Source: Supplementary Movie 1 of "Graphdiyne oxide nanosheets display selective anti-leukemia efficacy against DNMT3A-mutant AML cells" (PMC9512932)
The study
The authors test how carbon nanosheets, graphdiyne oxide (GDYO) and graphene oxide (GO), act on human acute myeloid leukaemia cell lines with or without a mutation in the DNA methyltransferase gene DNMT3A, including whether they affect the actin cytoskeleton.

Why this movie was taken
It is the PBS (no nanosheet) control for companion movies of the same line given GDYO or GO. OCI-AML3 cells (DNMT3A-mutant) express Lifeact-tdTomato, which labels filamentous actin, and sit on fibronectin-coated glass. Methods describe TIRF imaging over 48 h, one image every 10 min, with treatment added at time zero. The caption says only "48 h", so it is unsure whether the clip spans 48 h or was taken at about 48 h. Single panel; the frames appear to be false-coloured for intensity (probably dark blue low, purple and red intermediate, orange high), but no colour key is given. No clock or scale bar is visible. The file has 56 frames but only about 9 distinct images.

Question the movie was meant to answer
How do the Lifeact signal and the outline of an OCI-AML3 cell behave over time without nanosheets?

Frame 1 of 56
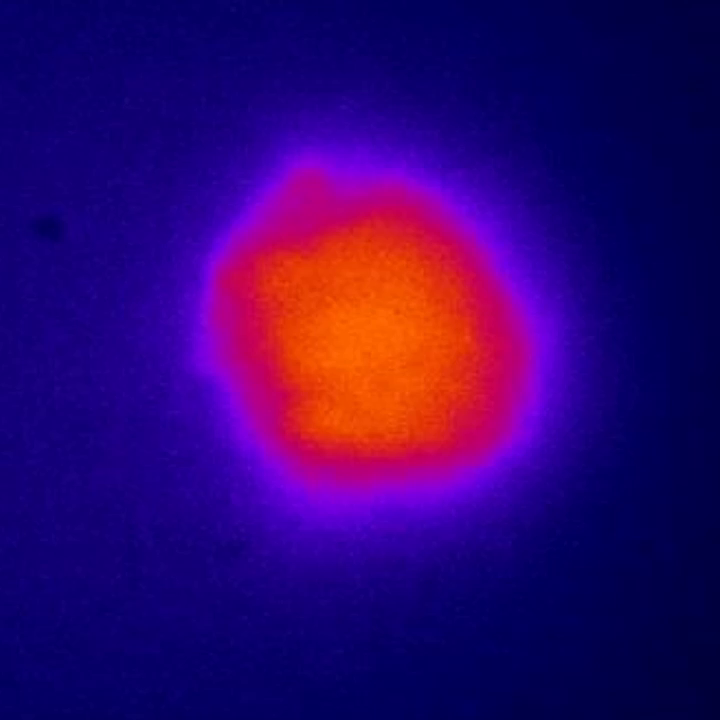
This OCI-AML3 cell is a DNMT3A-mutant leukaemia blast resting on fibronectin, a matrix that such cells typically grip through integrins such as α4β1 and α5β1. Beneath its membrane, a blood cell keeps a thin actin cortex that is constantly rebuilt: Arp2/3 and formins assemble filaments, cofilin helps dismantle them, and myosin II pulls on the mesh. Assembly pushes out ruffles and lamellipodia, while contraction rounds the cell or drives blebs. Lifeact-tdTomato reports filamentous actin but also binds monomers, so diffuse signal need not all be filaments. With only PBS added, the movie tests how much signal and outline change without nanosheets, the baseline for judging GDYO or GO.

At the start the cell is compact and weakly polarised, with no long lamellipodium or trailing uropod. Lifeact is strongest over a broad central region and falls toward the margin, with no resolvable stress fibres or bright cortical ring; this probably reflects a broad contact or a thick cell body, since the soft halo suggests out-of-focus light. The margin is slightly angular, and one small, dimmer bump projects from it, perhaps a ruffle or a bleb. The cell appears intact, with a substantial Lifeact signal, but a single frame cannot show whether its actin is turning over.

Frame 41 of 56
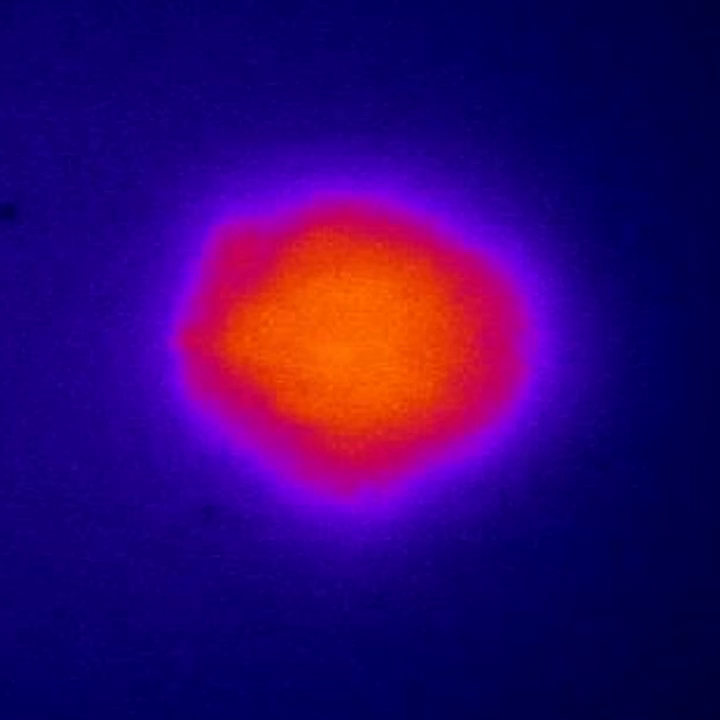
The untreated cell has mostly turned on the spot rather than rebuilt its edge. The dim bump and the flank corner beside it have moved round the margin together, by roughly 25–30°, so the bump is now the broad shoulder and the corner is the small pointed protrusion beyond it. An image between these two, first shown at frame 21, catches the bump about halfway, so this is probably one lasting feature being carried round rather than an old bump lost and a new one formed. The cell's long axis turns with them. Two background specks turn by only about 4°, so rotation of the recording cannot explain it.

A blood cell held loosely through a few integrin contacts could rock or roll like this, passively or under uneven cortical tension; the movie does not show which. Some real reshaping remains once the turn is allowed for: the outline is modestly more elongated, from about 1.15 to 1.25 times as long as wide, and the corner looks sharper. Local actin assembly, myosin II contraction or tilting could do this. The Lifeact-rich centre stays about as bright, so there is no sign of large-scale filament loss. Small shifts in position are not reliable evidence of crawling, because specks in the background move too.

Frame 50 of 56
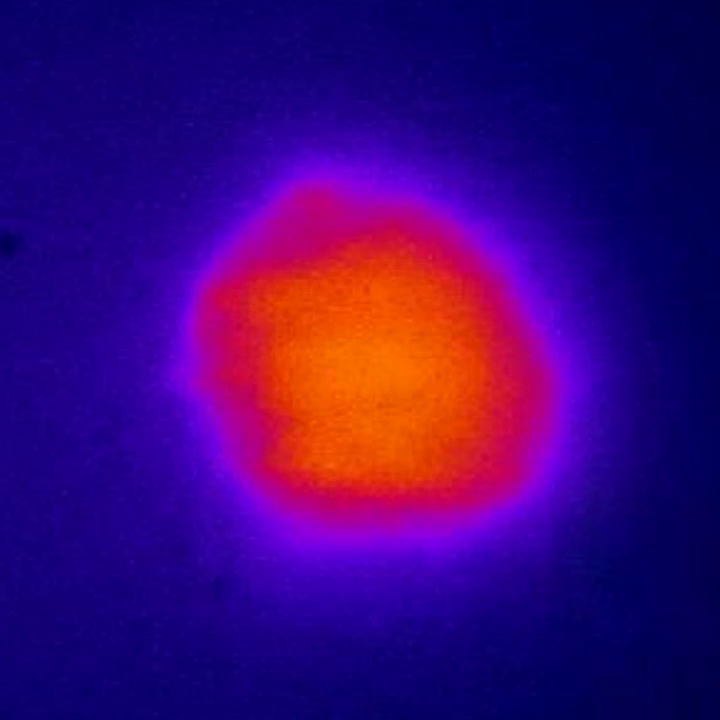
The untreated cell has turned back by nearly 30°, so its features return to where they began: the dim apex, the flank corner and the flat base again sit as they did at the start. The pointed protrusion was not simply withdrawn, and the tapered margin was not filled by spreading; both fit the same outline swinging back while the background stays within a few degrees. The elongation has also eased, to about 1.16 times as long as wide. A cell that swings away and returns could be tethered at a few sites on fibronectin and rock about them, though that is a guess.

The margin differs from the first image by only a few percent at most places once size is allowed for, so little of its cortex has been lastingly remodelled. The outline is about a tenth larger than at the start, but two background specks have also separated by nearly a tenth, so most of this is a change of scale rather than spreading. The Lifeact-rich centre enlarges with the cell and is about as bright, so filament loss is not evident.

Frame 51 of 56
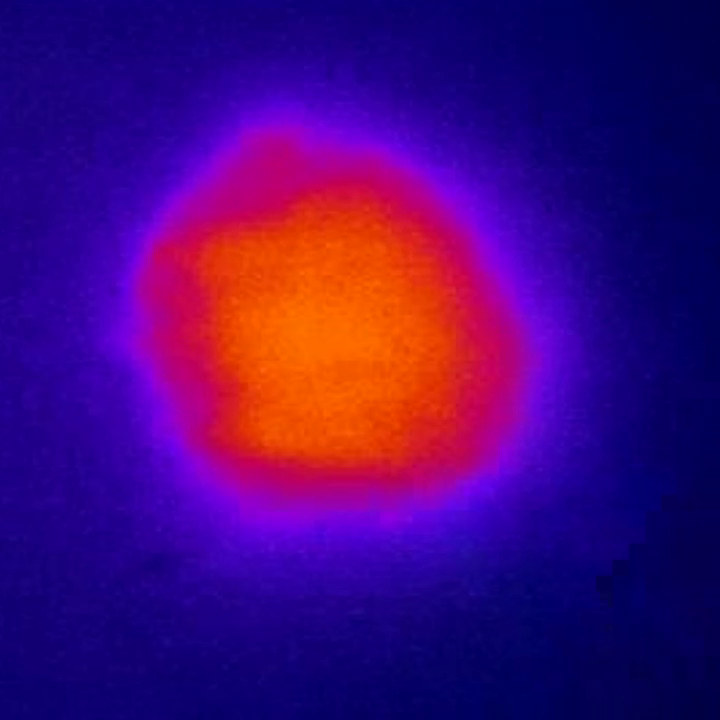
The untreated cell holds its shape over this step. Its dim apex persists, along with the flank corner and flat base, so the cortex keeps these features from one distinct image to the next. Once size is allowed for, the margin matches the previous image to about 1%, with no measurable turn. The slightly clearer apex and the lobe of the Lifeact-rich centre are too small a difference, in this blurred signal, to count as actin assembly.

The outline is about 8% larger in all directions, but a background speck has moved away from the cell's centre by the same fraction and along the same bearing. A change of scale in the recording therefore explains the growth better than even spreading on fibronectin, and the cell's displacement is not evidence of crawling. Central Lifeact brightness is about the same, again giving no sign of filament loss without nanosheets.

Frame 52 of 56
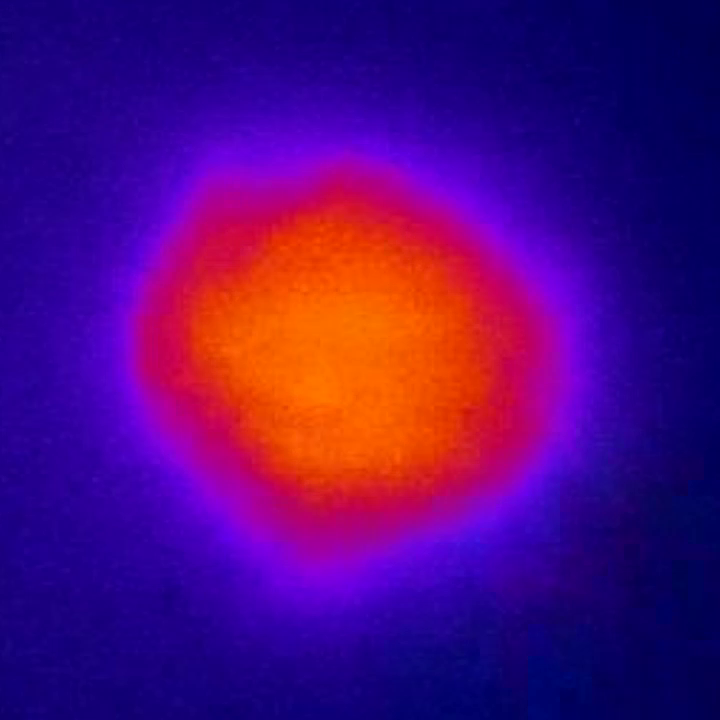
The untreated cell turns on the spot again after the brief stable step. Its apex, flank corner and base swing round together by about 20°, which makes the apex look like one of two low shoulders and carries the base corner round to form the blunt, dim corner. A background speck keeps its bearing from the cell to within about a degree, so the recording has not rotated and the cell itself has moved. The pose closely matches the image shown from frame 21 to frame 40, apart from size, so the cell has come back to a posture it held before, as a loosely gripped blast rocking about its contacts might.

Turning does not explain everything. Compared with the previous shape, the flank beside the blunt corner is drawn in by up to about 7% and a stretch near the apex is fuller by about 5%, so modest cortical reshaping or tilt accompanies the turn. The Lifeact-rich centre has become rounder at equal or slightly higher brightness, so filament loss is still not evident. Crawling remains unproven.

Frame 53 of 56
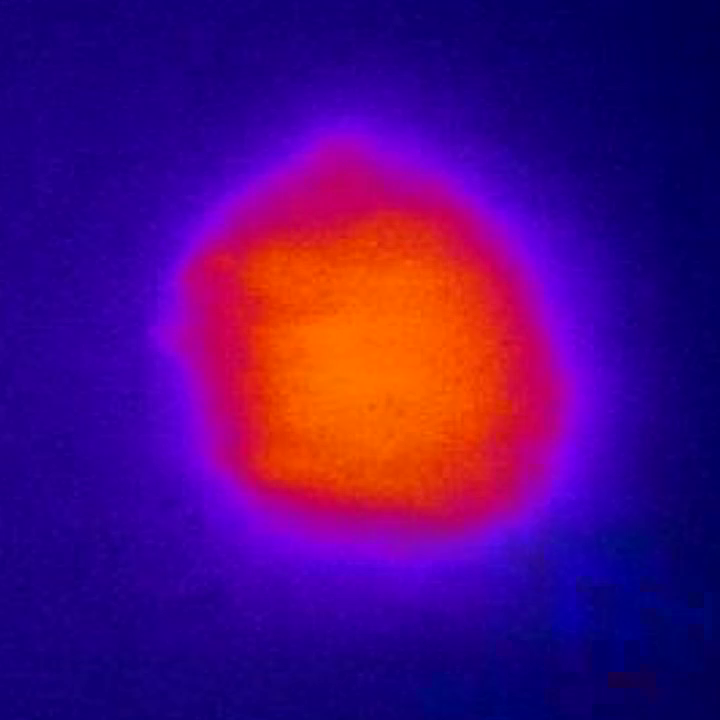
The untreated cell swings back the other way, by nearly 30°, and regains the outline it had two images earlier. The taller dim apex, the flank corner with its small nub and the gently curved base are the same features it showed before the last turn, now about 8° past their earlier places. Allowing for that turn and a slight size change, the margin matches the image of frame 51 to about 1%. The background speck changes bearing by only about 3°, so the recording has not rotated.

The apparent narrowing is therefore mostly a mildly elongated cell changing direction, and myosin II contraction or loss of grip along one flank is not needed to explain it. Rocking about a few contacts with fibronectin is a plausible cause, passive or driven by the cell. The apex is dimmer than the centre, perhaps because it is thin or lifted off the glass. The Lifeact-rich centre stays about as bright, so there is no sign of filament loss.

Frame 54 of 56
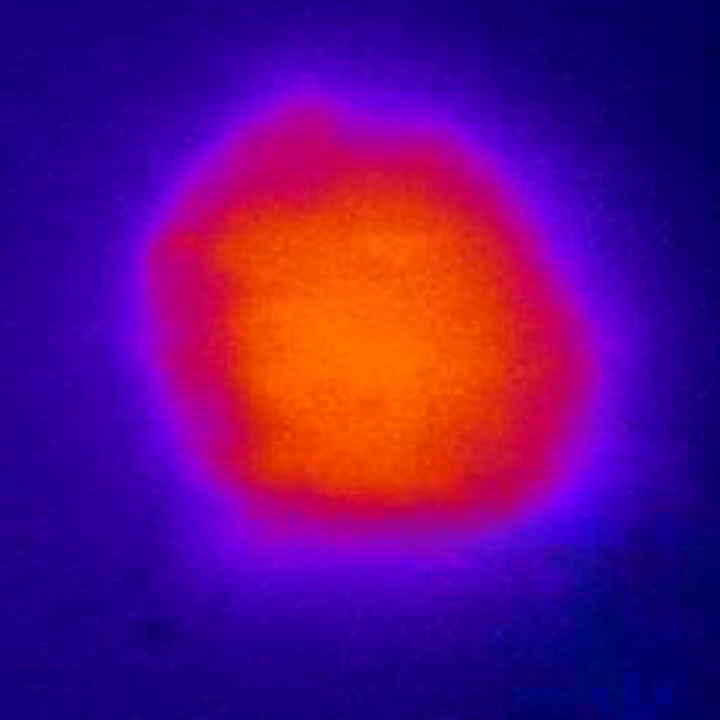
The untreated cell keeps its overall outline over this step, although it appears larger. Its width and height both grow, and one change of scale of about 13% with a turn of about 6° accounts for nearly all of it. Its flanks therefore need not have re-extended over fibronectin, and the apparent broadening is not good evidence of relaxed myosin II tension. A faint background speck also moves away from the cell, by at least the same fraction, which again favours a change of scale over spreading.

The clearest remaining difference is beside the apex, where a low shoulder is better defined across a shallow dip, a change of about 5% of the cell's radius. A small ruffle or bleb, or slight tilt, could produce this. The dim border enlarges a little more than the Lifeact-rich centre, as a thin spreading edge would, though defocus could also do this. The centre stays about as bright, so filament loss is still not evident.

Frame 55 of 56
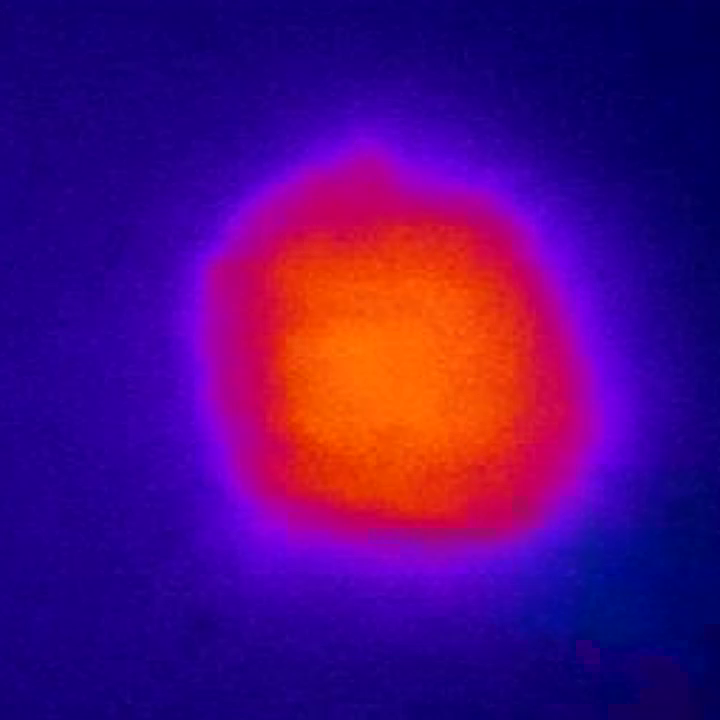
The untreated cell mostly holds its shape over this step, so its cortex is stable enough to keep the apex, the low shoulder beside it and both flank corners in the same order and proportions. The outline is about 11% smaller, but a background speck has drawn closer to the cell by the same fraction, so a change of scale fits better than myosin II contraction or loss of grip on fibronectin. The cell's landmarks turn together by about 7° while the speck's bearing changes by less than a degree. That small swing therefore probably belongs to the cell, in keeping with its earlier rocking, and not to the recording.

What remains is subtle: the apex is slightly more pointed and the flank corner a little softer, perhaps modest local actin remodelling, though blur could do the same. The Lifeact-rich centre shrinks with the outline and stays about as bright, so filament loss is still not evident.

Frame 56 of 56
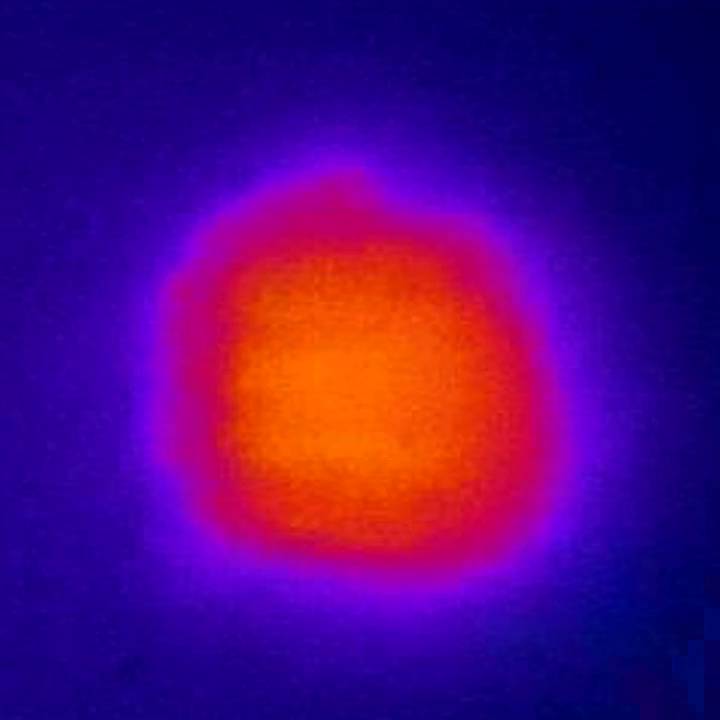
The untreated cell ends the movie intact and still compact, having changed only subtle parts of its cortex in this step. The apex, the low shoulder beside it and both flank corners keep their order, but the apex is lower and blunter, and the flank on its far side from the shoulder bulges out by up to about 7% of the cell's radius. The overall size differs by only 4%, and the bulge remains when that is allowed for. Slight protrusion along that flank and actin disassembly or myosin II tension at the apex could produce this, though tilt or blur could contribute. The background speck shifts the same way as the cell, and further, so crawling is not shown.

The Lifeact-rich centre is slightly rounder and about as bright. Across the distinct images, then, the PBS-treated cell mostly rocks to and fro with its outline largely kept, and reshapes its margin only modestly, without visible collapse or large-scale Lifeact loss. That is a useful baseline for GDYO or GO, but one blurred cell with uncertain timing cannot give turnover rates.

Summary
This leukaemia blast keeps its shape by balancing actin assembly against myosin II tension in a thin cortex that integrins can anchor to fibronectin; AML cells bind fibronectin through α4β1 [PMC3259714]. Without nanosheets, it stays intact and compact from frame 1 to frame 56, with a Lifeact-rich centre that never dims noticeably. Elapsed times cannot be given: the span is uncertain, and the file holds only ten distinct images, the first three shown for many frames each (frames 1–20, 21–40 and 41–49).

Most of the apparent reshaping is the cell turning on the spot. Its apex, flank corner and base swing about 25–30° one way by frame 41, back by frame 50, about 20° again at frame 52 and nearly 30° back at frame 53. Background specks change bearing by only a few degrees. Most of the apparent growth is a change of scale: between frames 1 and 50 the outline grows about 11% and two specks separate by about 9%. The real reshaping that remains is modest: extra elongation at frame 41, a drawn-in flank at frame 52 and a bulging flank with a blunter apex at frame 56.

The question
The movie answers this partly. Without nanosheets, this OCI-AML3 cell remains whole, and its central Lifeact signal stays the same to within a few percent, if anything slightly brighter. There is no sign of collapse or large-scale filament loss. The outline keeps recognisable landmarks, so persistence with rocking is better supported than extensive remodelling, and spreading is not shown.

In the companion movies of this line, the displayed Lifeact signal above background falls by about 70% with GDYO and about a third with GO. The steadiness here is therefore a useful contrast, although each is a single cell. The PBS-treated HL-60 cell also dims, by about a quarter, so some loss can occur without nanosheets. Actin turnover, migration and 48 h stability remain unresolved: there is one blurred cell and no clock, and Lifeact also binds monomeric actin [PMC7717565].

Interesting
1. The cell rocks between a few postures. The outline of frame 21 recurs at frame 52, and that of frame 1 at frames 50 and 51, apart from size. This suggests loose tethering to fibronectin, but flow, or images close in time, could contribute. Confidence is moderate to high that the cell, not the recording, turns, and low for the cause. Fixed beads on the glass and integrin-blocking antibodies would test this.

2. The cell keeps one lasting asymmetry, a dim apex beside a flank corner, which travels round with each turn. It could be a stable polarity site, a thin ruffle or a lifted edge. Confidence is high that it persists, low for its cause. Timestamped raw images with membrane, myosin II and integrin markers would help.

3. Lifeact forms a broad central plateau without resolvable stress fibres or podosomes. This could mean a fine actin mesh, a thick cell body or unbound probe. Saturation is an unlikely cause, because the plateau appears to lie only a little above the middle of the displayed scale, although no colour key is given. Confidence is low, because of blur. Phalloidin staining, a soluble tdTomato control and confocal sections would help.

